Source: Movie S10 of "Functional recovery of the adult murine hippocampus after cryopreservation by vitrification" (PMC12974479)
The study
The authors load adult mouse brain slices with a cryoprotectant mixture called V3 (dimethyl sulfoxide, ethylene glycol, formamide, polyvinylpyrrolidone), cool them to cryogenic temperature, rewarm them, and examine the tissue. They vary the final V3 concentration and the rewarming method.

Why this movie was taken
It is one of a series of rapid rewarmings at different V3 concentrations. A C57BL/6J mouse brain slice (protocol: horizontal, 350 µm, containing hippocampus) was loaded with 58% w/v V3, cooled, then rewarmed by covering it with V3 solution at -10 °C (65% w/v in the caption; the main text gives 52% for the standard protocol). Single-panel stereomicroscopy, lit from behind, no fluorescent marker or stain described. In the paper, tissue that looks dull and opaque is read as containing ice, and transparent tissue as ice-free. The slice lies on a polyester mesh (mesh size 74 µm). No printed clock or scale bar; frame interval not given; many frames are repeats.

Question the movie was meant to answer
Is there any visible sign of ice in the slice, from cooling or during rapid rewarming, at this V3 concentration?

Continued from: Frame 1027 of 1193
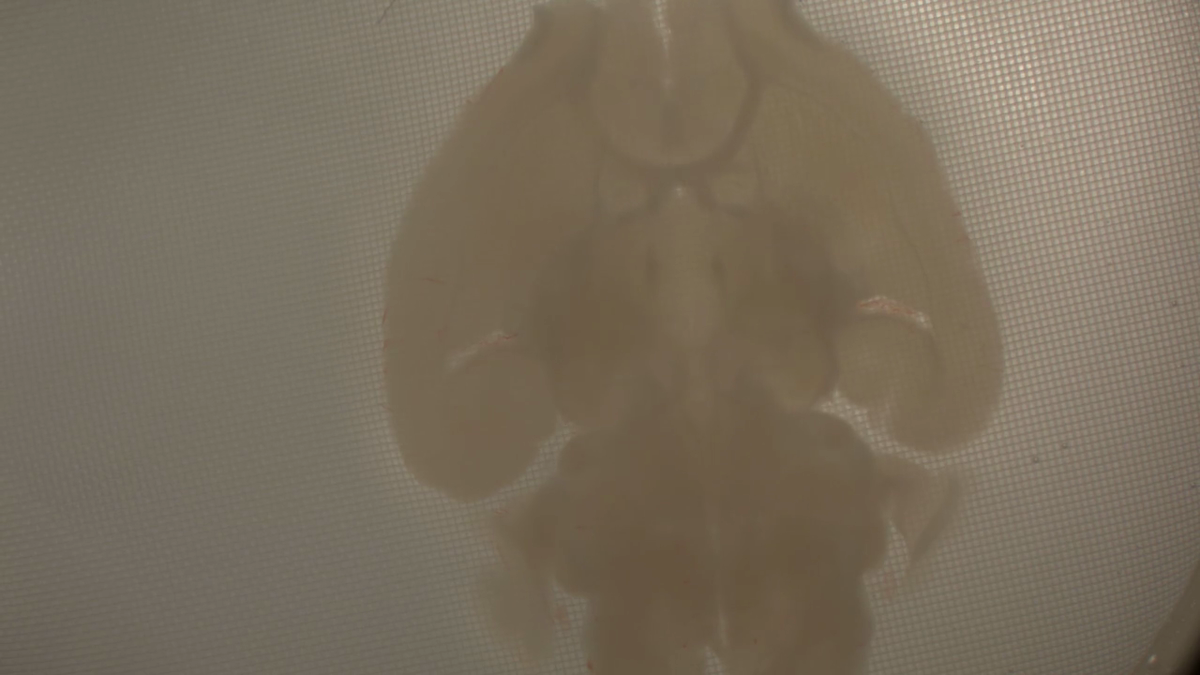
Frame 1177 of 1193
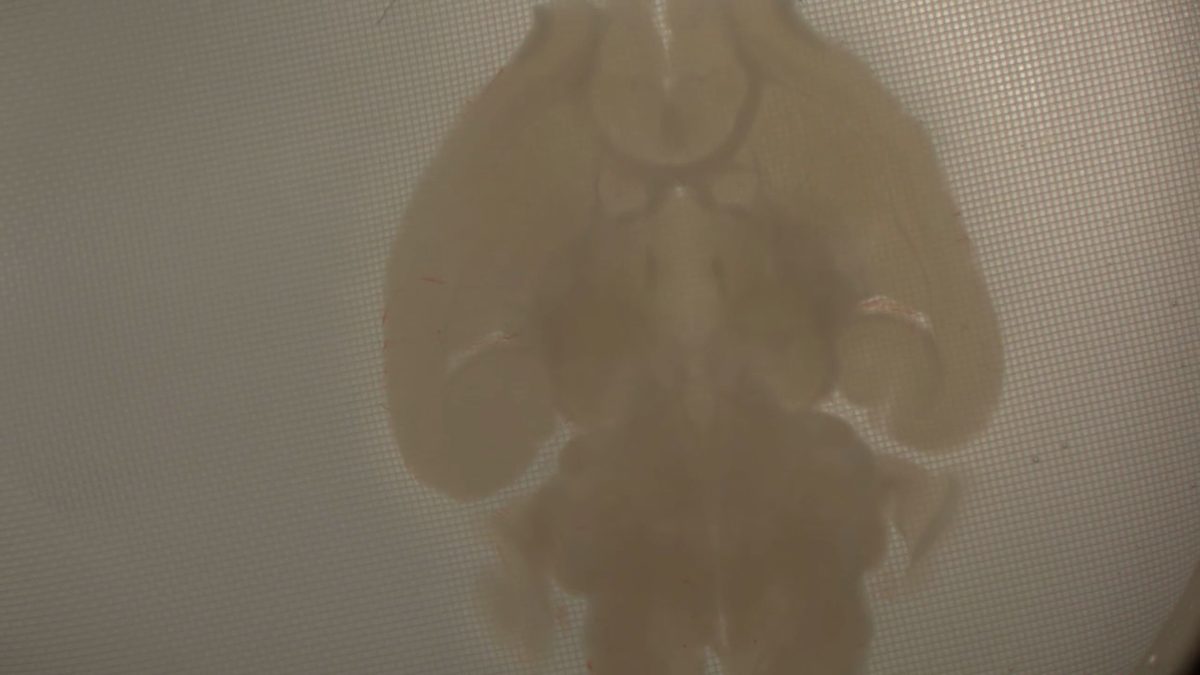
The slice nears the end of the movie with no visible ice growth, and the view through it is now at its clearest since V3 covered it. In the clearer hemisphere, individual mesh threads show through the hippocampus and lateral cortex, more distinctly than before V3 was added. Light can carry that fine pattern only through tissue that scatters it weakly, so coarse ice there is very unlikely. The cortical line, hippocampal edge and reddish material in the slit persist.

The veiled hemisphere ends somewhat clearer: the hippocampus shows a more complete rounded border, and the small reddish flecks on its cortex, probably blood in vessels, lie where they did in the cold slice. The mesh beside it sharpens over the same interval, so a thinning veil explains the gain better than melting ice. The thalamic duskiness remains paired, and has returned close to the strength it had before wetting.

Together, these observations fit 58% V3 keeping water from forming visible ice in this slice during the recorded rewarming. The cortex is about as bright relative to the neighbouring mesh as it was at the start, which gives no sign that a large amount of ice from cooling melted. Neither point excludes very fine or brief ice, or shows that the neurons survived.

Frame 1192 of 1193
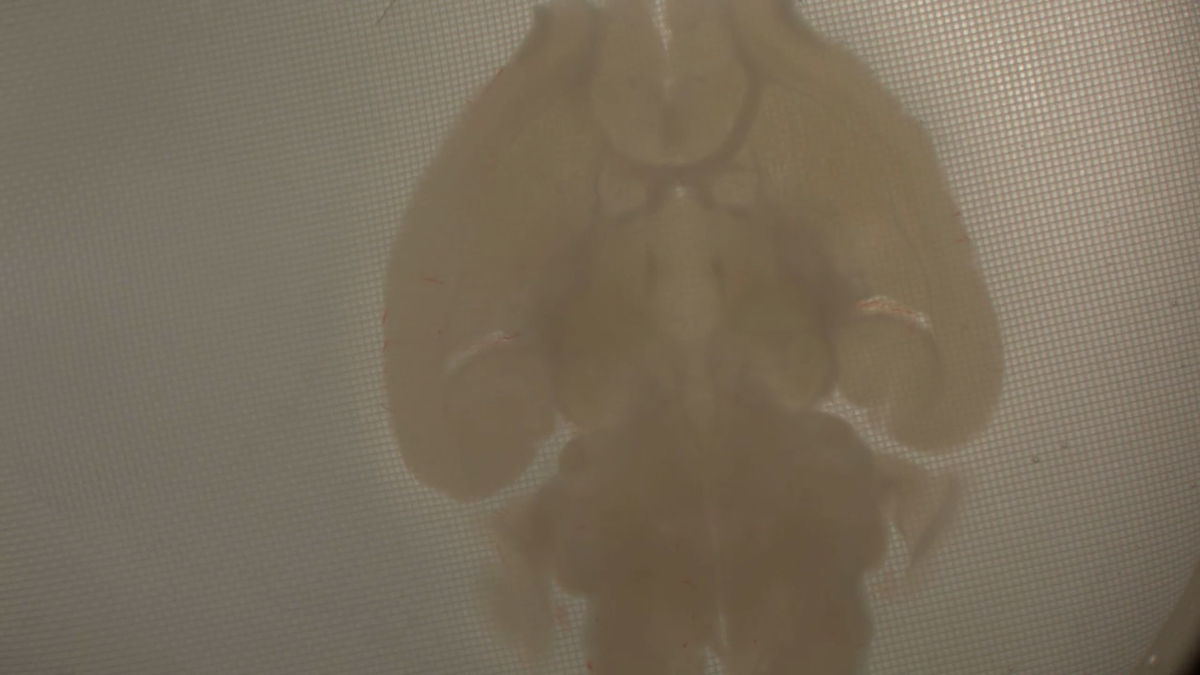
The slice reaches the end of the movie with no new opacity, and nothing in it visibly changes. The commissural band, the small paired marks beside the midline, the hippocampal edges and the reddish material in both ventricular slits stay in place. Mesh threads remain visible through the cortex and hippocampus of the clearer hemisphere, and the duskiness at the thalamic borders does not spread, so no late ice growth is seen.

The pale tissue behind the liquid front did not last: cortex is again about as bright beside the mesh as it was when cold. A lasting gain would have been expected if much ice from cooling had melted, so that lightening belonged mainly to the moving liquid.

Overall, the movie fits 58% V3 suppressing visible ice growth during rewarming, probably because little freezable water remained and viscosity slowed crystal growth. Brainstem and fibre tracts stay too dark for fine ice to be judged, and a faint haze elsewhere could be missed. Preserved anatomy at this scale does not show intact membranes, synapses or living neurons.

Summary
V3 replaces much of the tissue water and raises viscosity, so the remaining liquid can arrest as a glass on cooling. On rewarming, molecules regain mobility, and nuclei can grow into ice before melting. Only frame numbers give the timing.

Until about frame 93 the pipette moved over the slice without releasing V3, so the tissue was probably still cold and kept its anatomy. V3 first spread near frame 99 and covered the slice by about frame 150. Far cortex darkened just ahead of the liquid edge, recovered behind it, and later returned to its starting brightness relative to the mesh: a passing optical effect of the liquid, not lasting clearing. A veil outside the tissue, probably vapour or unevenly mixed V3, then dulled one hemisphere, fluctuated, and thinned more steadily from about frame 730. Hippocampus, cortex, fibre bundles and ventricular slits kept their borders to frame 1192. The sideways shift near frame 388 moved mesh and dish too.

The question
I saw no convincing sign of ice, from cooling or during rewarming, at 58% V3. In a companion slice loaded with 56%, dark specks crowd the hippocampus and deep cortex before V3 is added and vanish afterwards. At matched magnification neither hippocampus here shows such specks at frame 1. In a 59% slice described as free of ice from cooling, the same dusky strip runs ahead of the liquid, so that strip is not evidence of freezing. At the end, mesh threads show through the clearer hemisphere's cortex and hippocampus, more distinctly than at the start, which coarse ice would prevent.

Limits remain. Cooling itself and tissue temperature are not shown, the other hemisphere was veiled for long periods, and brainstem and fibre tracts are too dark to judge. Fine or brief ice could be missed.

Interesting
1. Dusky zones beside the thalamus are paired at frame 1, weaken when V3 arrives, and regain nearly their original contrast by 1192, in step with the clearing mesh. This favours dense myelin, perhaps the internal capsule, seen through a changing veil, over ice that melts. Fairly sure. Myelin staining of the same slice, and imaging before cooling, would test it; measuring V3 locally would show whether tracts load more slowly.

2. Short reddish flecks in the lateral cortex stay at the same tissue positions from frame 1 to 1192, several running inward from the surface. They are probably blood trapped in penetrating vessels. Sure of the position, less of the identity. Red-cell and endothelial labelling would test it; perfused brains would show whether trapped blood affects ice formation.

3. A speckled patch and a jagged line on the bare mesh disappear once V3 covers them, and speckled patches also lie on the mesh beside the 56% and 57% slices. They may be frost or frozen film, so material outside the tissue could have frozen while the slice did not. Low confidence. Filming the mesh during cooling, with and without residual V3, would test it.

4. The slice looks about 1% wider at the end, but the mesh spacing also grew about 1%, so magnification explains it and no large swelling or shrinkage is seen. Moderately sure; thickness is unseen. Thickness and cell-volume imaging through V3 removal would test it.

